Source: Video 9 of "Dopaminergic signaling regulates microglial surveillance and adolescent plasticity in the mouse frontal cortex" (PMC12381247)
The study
The authors use two-photon imaging through a chronic cranial window in awake, head-fixed adolescent and adult mice to ask whether microglia in the frontal cortex (area M2) respond to dopamine signals, and how they relate to boutons on dopamine axons. Dopamine axons are activated with light, with or without drugs acting on dopamine or purinergic receptors.

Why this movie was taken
It is the saline (Sal) control for adolescent mice given a D2 receptor agonist or a D1 receptor antagonist. Cx3cr1-GFP x Th-Cre mice have GFP-labelled microglia, shown here in greyscale; dopamine axons carry ChR2-tdTomato (no separate axon colour is shown). Saline was injected about 15 min before stimulation (473 nm, 50 Hz, 10 pulses per train, one train per min for 10 min). Single panel, one field, 8 frames at 10 min intervals, labelled 10 to 80 min, covering the period after stimulation; the clock appears to count from the first light train. Each frame is a 30 µm maximum projection. Scale bar 20 µm.

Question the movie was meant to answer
Do microglial processes, and the area they cover, change in the period after stimulation in saline-treated mice, and if so how?

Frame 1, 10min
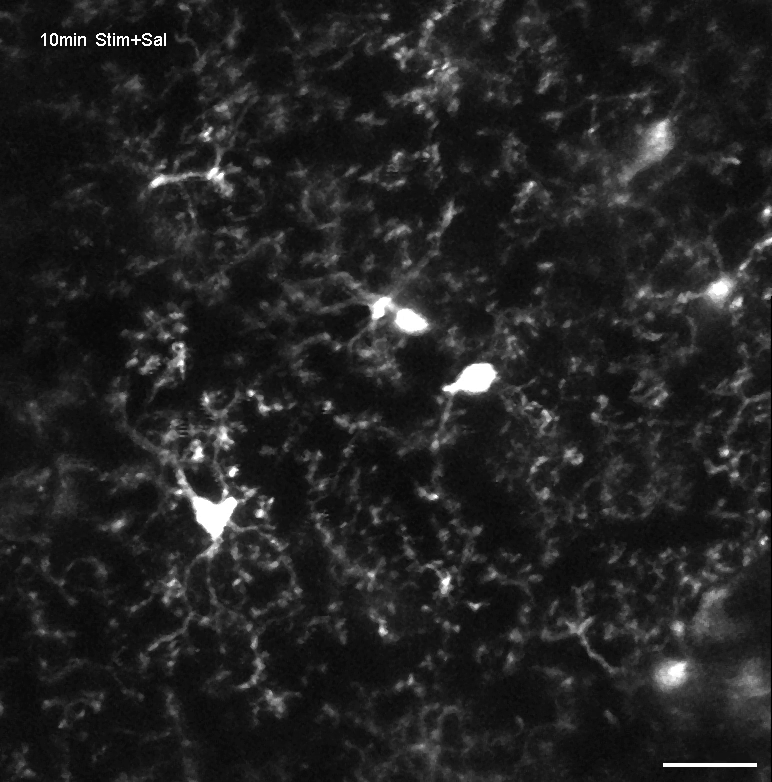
Microglia, the resident immune cells of the brain, tile the adolescent frontal cortex here, each holding a small cell body roughly in place while thin processes extend and retract over minutes, sampling synapses and axons. Cx3cr1-driven GFP fills the cells. The dopamine axons running among them carry ChR2 but are not shown, so contacts with boutons cannot be judged. In other work, ATP and ADP acting on P2RY12 steer processes toward damage, while resting surveillance depends on the potassium channel THIK-1 rather than P2RY12 (PMC5783715); noradrenaline keeps arbors smaller in wakefulness than in sleep (PMC10746140). This experiment asks whether dopamine release also acts on them; saline leaves the receptors unblocked, so any response should be the ordinary one.

By the clock, the ten light trains have just ended, so this is an early post-stimulation state rather than a baseline. The microglia look ramified and surveying: one triangular cell body sends out several primary branches that split into fine, knobbly tips, including two lower branches that leave a shared trunk and reach about 30 µm. Dark gaps probably hold neuronal cell bodies or vessels. Above it, two bright lobes are joined by a continuous bridge, probably one cell body with a thick branching hub. I see no swollen, amoeboid cells or processes converging on one point, as injury would cause. Whether the arbors are growing needs later frames.

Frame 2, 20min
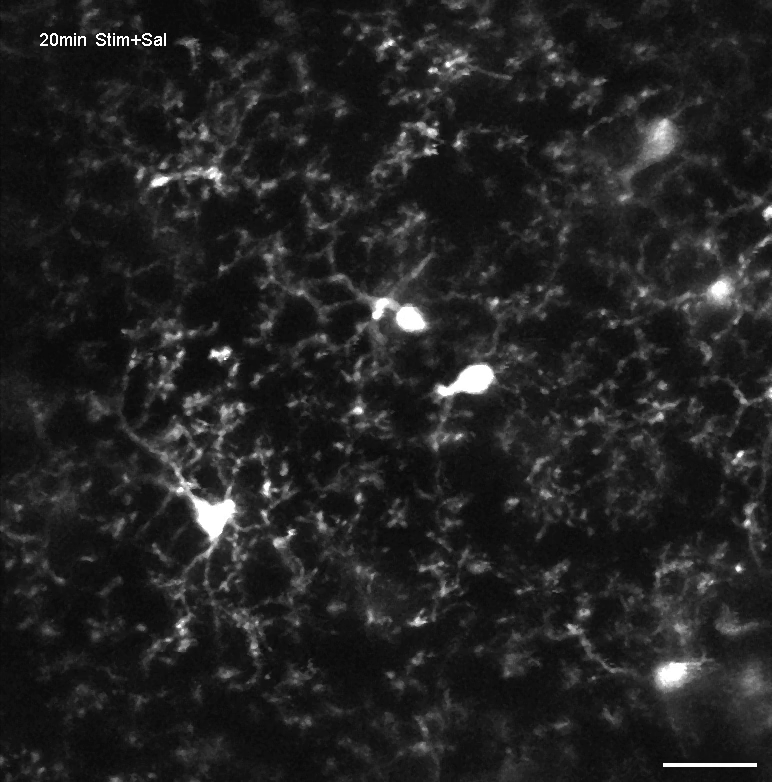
The microglia keep their cell bodies anchored and rebuild their finest branches, as surveillance normally does, probably by actin-driven extension and retraction at the tips. Around the triangular cell the main branches persist, but many knobbly endings sit in new places: a bright clump has appeared beyond its upper arbor while an older cluster nearby has faded. The hub cell above it shows both directions at once, its branches on one side now reaching out as a clearer, forked network while the long process on the opposite side has lost its outer 10 µm or so, including the swollen end.

Across the field, only about 40% of the fine process area seen at 10 min is still occupied, well above the 15% expected by chance, so the arbor is partly kept and largely re-laid. Motion or a small depth shift must contribute to that figure. Gains and losses are nearly equal, but the display appears brightness-matched from frame to frame, so a balance is expected and says little about net expansion. Tips do not gather at one site, which argues against a focal injury signal. If dopamine is acting, its effect cannot be separated from ordinary turnover here.

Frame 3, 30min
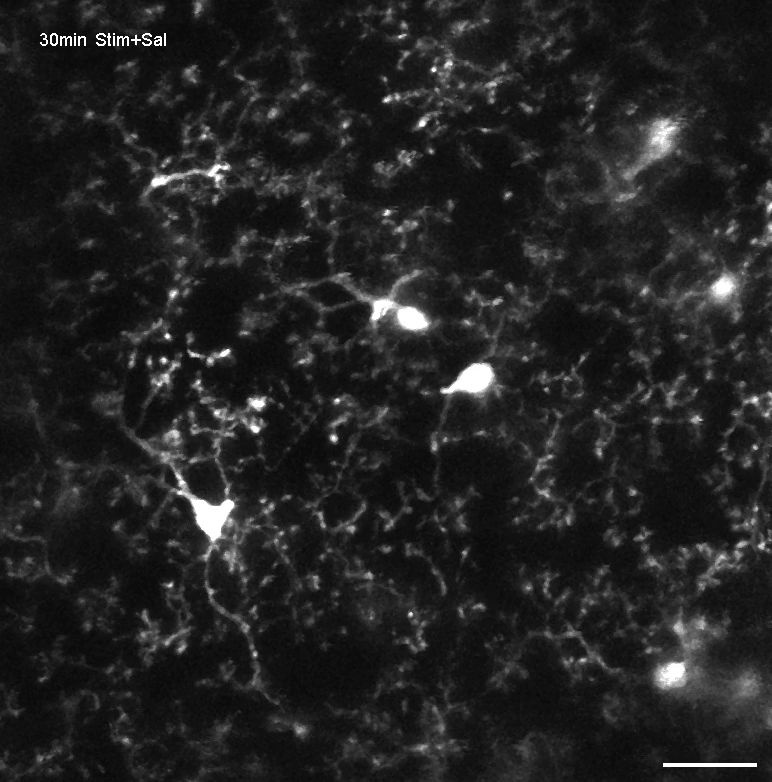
The microglia keep turning over their fine branches while their cell bodies hold position, and individual arbors are being reshaped. The triangular cell strips one lower process of its knobbly side branches, leaving a long, smooth process with a faint new tip, while its neighbouring lower branch has faded near the body, leaving separate knobbly fragments. The extra reach since 20 min is about 7 µm in 10 minutes, slower than the 1.6 µm per minute of processes running to damage in awake mice (PMC6513965). Because the same process already ended only a few micrometres short of here at 10 min, this looks more like simplification of an existing branch with a small advance than like new territory. On its upper side, one slender branch now carries bright, bulbous tips, and the clump beyond it has opened into a short hooked process, probably a tip spreading and probing locally.

The hub cell has swapped a straight process for a shorter, thicker, curved one. Thin branches between cells toward the right of the field look crisper, but the area they cover has not risen, and the whole frame is sharper. Tips still share no target, and dopamine's part remains unresolved.

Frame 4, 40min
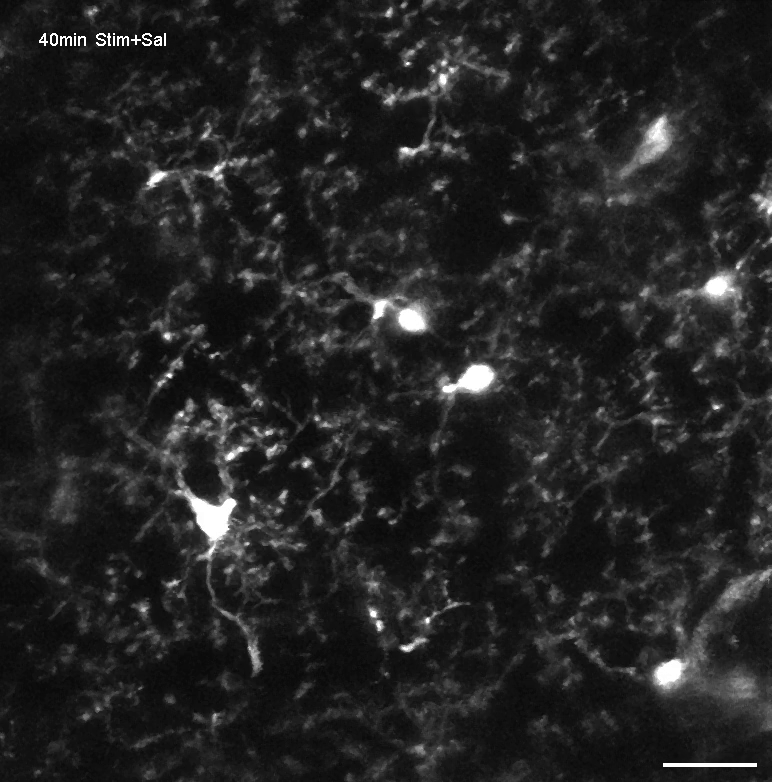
The microglia are still swapping branches around fixed cell bodies, and this interval looks more like redistribution than expansion. The triangular cell's lower process now ends in a thick, blunt tip, and the faint reach beyond it is gone, so the extension I described at 30 min did not last. Roughly 8 µm of retraction would fit, with membrane and cytoplasm probably gathering at the withdrawing end. On its upper side the long branch has faded and the hooked process has disappeared, while knobbly endings crowd closer to the body.

The hub cell's forked network and curved process are also less distinct, yet an arbor near the top of the field now shows a clear branch ending in bulbous tips. The neighbouring cell develops small lobes at the pole that bears its descending process, and a second, faint process about 10 µm long now points from there toward the triangular cell's territory. A broad curved band joined to the lower-right cell, possibly along a vessel, has come into view. It could be that cell's own sheet-like process or a local depth change; the blurred cell body in the upper right looks unaltered, so a shift of the whole field is less likely. No dopamine effect can be isolated.

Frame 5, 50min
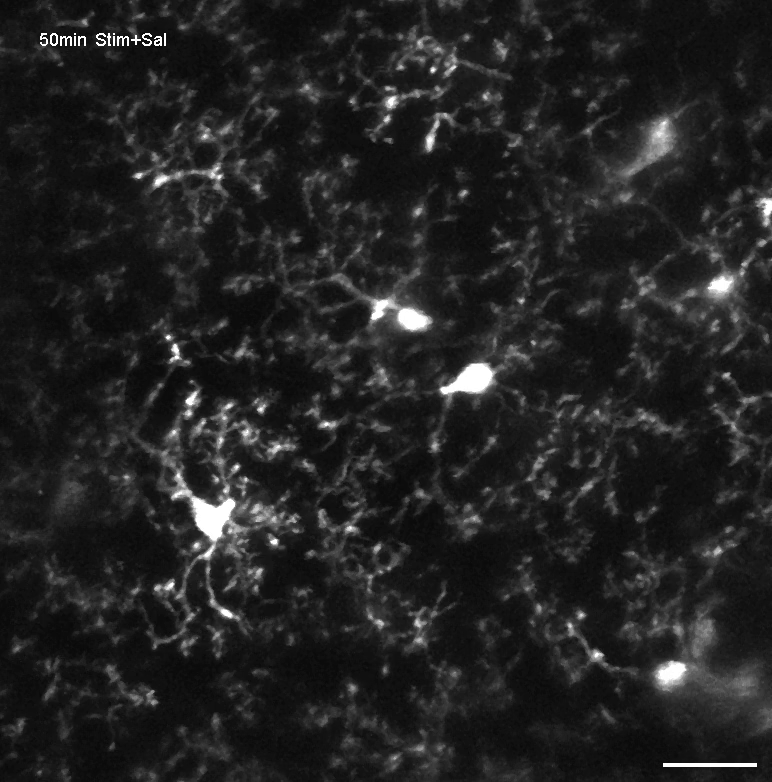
The triangular microglia trades one lower process for another, showing how an arbor can change direction while its cell body stays put. The process that ended bluntly at 40 min now stops at a bright swelling with only a faint tip beyond, more than 10 µm nearer the body, which fits continued withdrawal. Beside it, the lower branch that had faded is clear again, curving some 20 µm outward and forking into knobbly tips. Regrowth is plausible, probably by actin-driven extension, but the branch may partly have returned from another depth.

The neighbouring cell lengthens its second process toward the triangular cell: the faint stretch of about 10 µm seen at 40 min now continues to roughly 25 µm, ending among the fine branches between the two cells. Its outer part may join endings of other cells. Its descending process can also be followed farther, to a tuft of fine endings. The curved band by the lower-right cell has mostly gone, leaving a short patch.

The area covered by processes around the triangular cell is about the same as at 40 min, so this remains exchange rather than growth, and any role for dopamine is unproven.

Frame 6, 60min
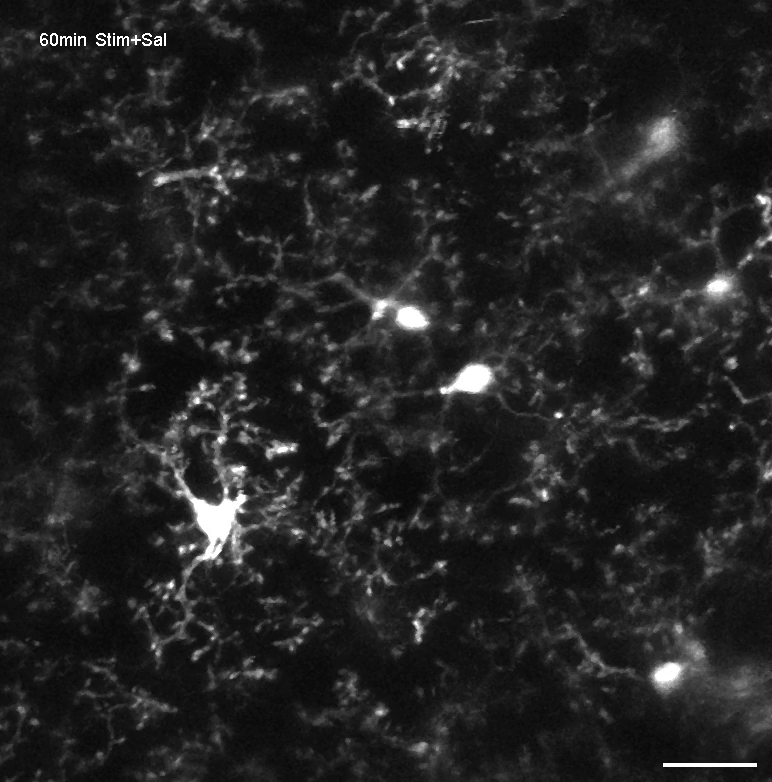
The triangular microglia appears to complete the withdrawal of one lower process while keeping its replacement. The process that ended in a bright swelling at 50 min is gone over about 15 µm, leaving short, thick stubs at the cell body. Its stepwise shortening since 30 min makes true retraction more likely than a single depth shift, and its membrane and cytoplasm were probably drawn back into the body. The neighbouring lower branch looks thicker and more forked, so the cell still reaches this territory. Above, the central branch is more continuous, while the bright clump at the end of the outer branch has faded.

The neighbouring cell keeps its second process toward the triangular cell, which is now easier to trace from the body, while its descending process is dimmer but still present, and a thin, beaded one extends on its other side. The hub cell shows a longer, straighter second arm, forming a V.

Motion streaks smear some tips and broaden the triangular cell body, so small gains are unreliable. Covered area edges up around the triangular cell but falls toward the right of the field. Branch exchange continues without clear net expansion, and a dopamine effect remains unproven.

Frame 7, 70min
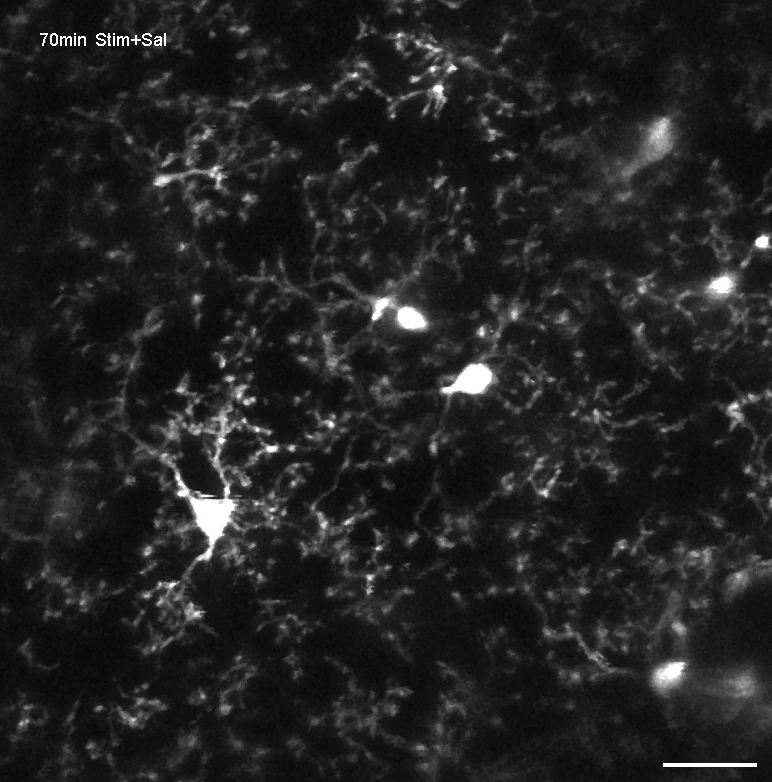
The microglia are still exchanging fine branches around anchored cell bodies, and the triangular cell now looks simpler below and more elaborate above. The short stubs left by its withdrawn process have gone, leaving one smooth lower trunk; they were probably absorbed into the cell body, though motion at 60 min may have exaggerated them. The trunk is thinner than at 60 min, and its spread-out forks have given way to a more compact knobbly tuft. Above, the central branch carries clearer side branches with bulbous tips, and the outer branch can be followed farther. The flat upper edge of the cell body is a motion artifact.

The neighbouring cell's descending process is brighter again and can be followed over roughly 25 µm, so its dimness at 60 min was probably at least partly a depth or motion effect. Its second process still leaves the pole toward the triangular cell and now meets a bright, knobbly cluster about 12 µm out. A knobbly tuft appears below the hub cell's branching point, though it may belong to another cell. The curved band by the lower-right cell has partly returned. Fine branches toward the right are back to their earlier coverage after the 60 min dip, which suggests recovery of image quality as much as growth. Net growth, or a dopamine effect, remains unproven.

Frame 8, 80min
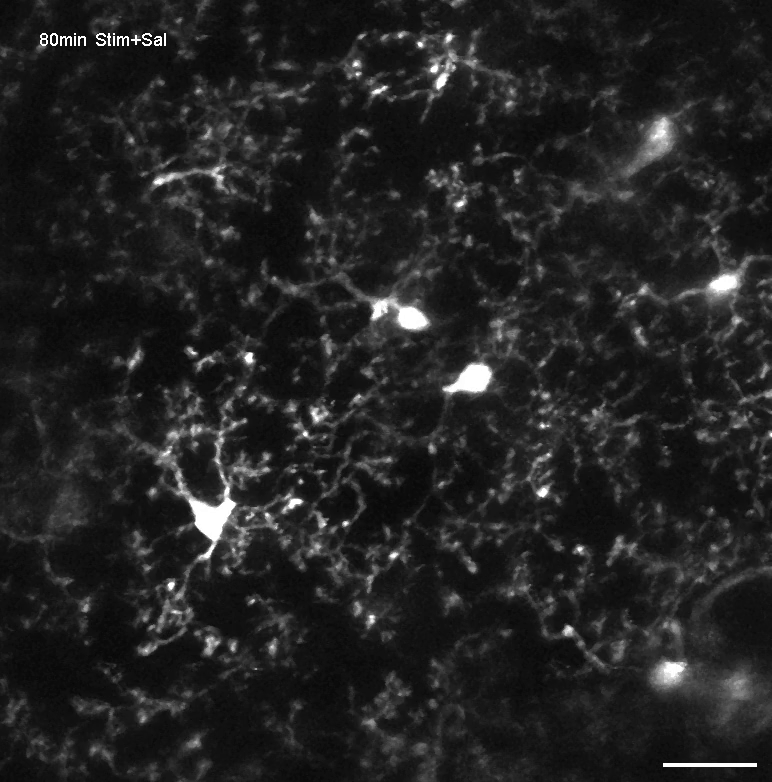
The triangular microglia and its neighbour now reach more toward each other, while both cell bodies stay anchored. From the triangular cell, a side process about 15 µm long, ending in a bright, bulbous tip, stands out where the previous frame showed only a faint mesh. The neighbour has lost the near part of the direct process it held toward this cell from 50 to 70 min; instead, a branch leaves its descending process near the bright bead and curves toward the triangular cell, so it seems to have exchanged one route for another. That branch was already faintly visible at 70 min. Other winding branches between the cells are clearer and denser, but their ownership is uncertain.

The triangular cell's central branch can be followed to a bright tip farther out, though the side branch that ended in a bulb at 70 min has gone. Below, the single trunk persists and its compact tuft has opened into looping forks. The hub cell's upper arm is fainter, and the far-right cell has swapped a bright knob for a smooth process. The curved band is now a sharp arc, perhaps a vessel wall or a process lying along one.

Seventy minutes show continual branch exchange, with process area around the triangular cell at its highest now. The field as a whole shows no rise, but its apparent brightness matching would hide one. Without a pre-stimulation frame, net expansion and a dopamine effect remain open.

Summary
Microglia survey the cortex by holding their cell bodies in place while fine processes extend, branch and withdraw. In other work, resting surveillance depends on the potassium channel THIK-1, with P2RY12 needed for outgrowth to damage (PMC5783715), and noradrenaline shapes arbor size across sleep and waking (PMC10746140); here saline leaves dopamine receptors unblocked. From 10 to 80 min the cell bodies stay anchored and most thick trunks persist, while only about 40-45% of fine process area is still occupied 10 minutes later, part of that loss being motion or depth. One lower process of the triangular cell is already about 30 µm long at 10 min, sheds side branches and reaches 35-40 µm at 30 min, is blunt at about 30 µm at 40 min, ends in a swelling about 16 µm from the body at 50 min, and is stubs at 60 min. Its neighbouring lower branch, present at first, fades at 30-40 min, is clear again by 50 min and lasts to 80 min. The neighbouring cell extends a second process toward it by 50 min, keeps it to 70 min, then reaches the same way by another branch at 80 min. No cells become amoeboid and no tips converge on one target, so nothing suggests injury. Actin-driven growth and retraction probably underlie the exchange.

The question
This movie answers it partly. Processes clearly change: the triangular cell's retraction (30 to 60 min) and the neighbour's second process (40 to 70 min) show it. Covered area is less clear. Around the triangular cell it rises late, at 60-80 min, and is 8% to nearly 40% above the 10 min value at 80 min, depending on the measure; the right of the field is unchanged and the upper field slightly lower. Total area stays constant, but the frames appear brightness-matched, so a field-wide rise or fall would be hidden. Turnover shows no marked trend and is not clearly different from that in the unstimulated and drug-treated fields, one field each. The authors describe increased surveillance across five saline mice; the local gain fits that but does not establish it. With no pre-stimulation frame, this movie cannot attribute any change to dopamine; that needs their measurements across animals.

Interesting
1. The triangular cell's two lower branches alternate: both at 10-20 min, one dominant at 30-40, both at 50, the other alone from 60. This could mean that branches compete for cytoskeleton or membrane, or respond to local cues. The retraction is fairly certain; the link between branches is a guess. Imaging every minute with an actin or microtubule reporter would test whether one branch's loss precedes the other's growth.

2. Bulbous endings appear on processes that are withdrawing (50 min) and on one that seems newly extended (80 min). They could be probing tips, retraction bulbs or phagocytic cups. The swellings are clear, their function is not. Imaging tips with labelled dopamine boutons and a lysosome marker would help.

3. The lower-right cell lies beside a curved band that changes shape in most frames and becomes a sharp arc at 80 min, perhaps a vessel wall or a process along it. It may be a vessel-associated microglia, as described next to pericytes (PMC10952742), or a perivascular macrophage, some of which express CX3CR1 (PMC9712536). Confidence is low. A vascular dye, with P2RY12 and CD206 staining, would distinguish them.

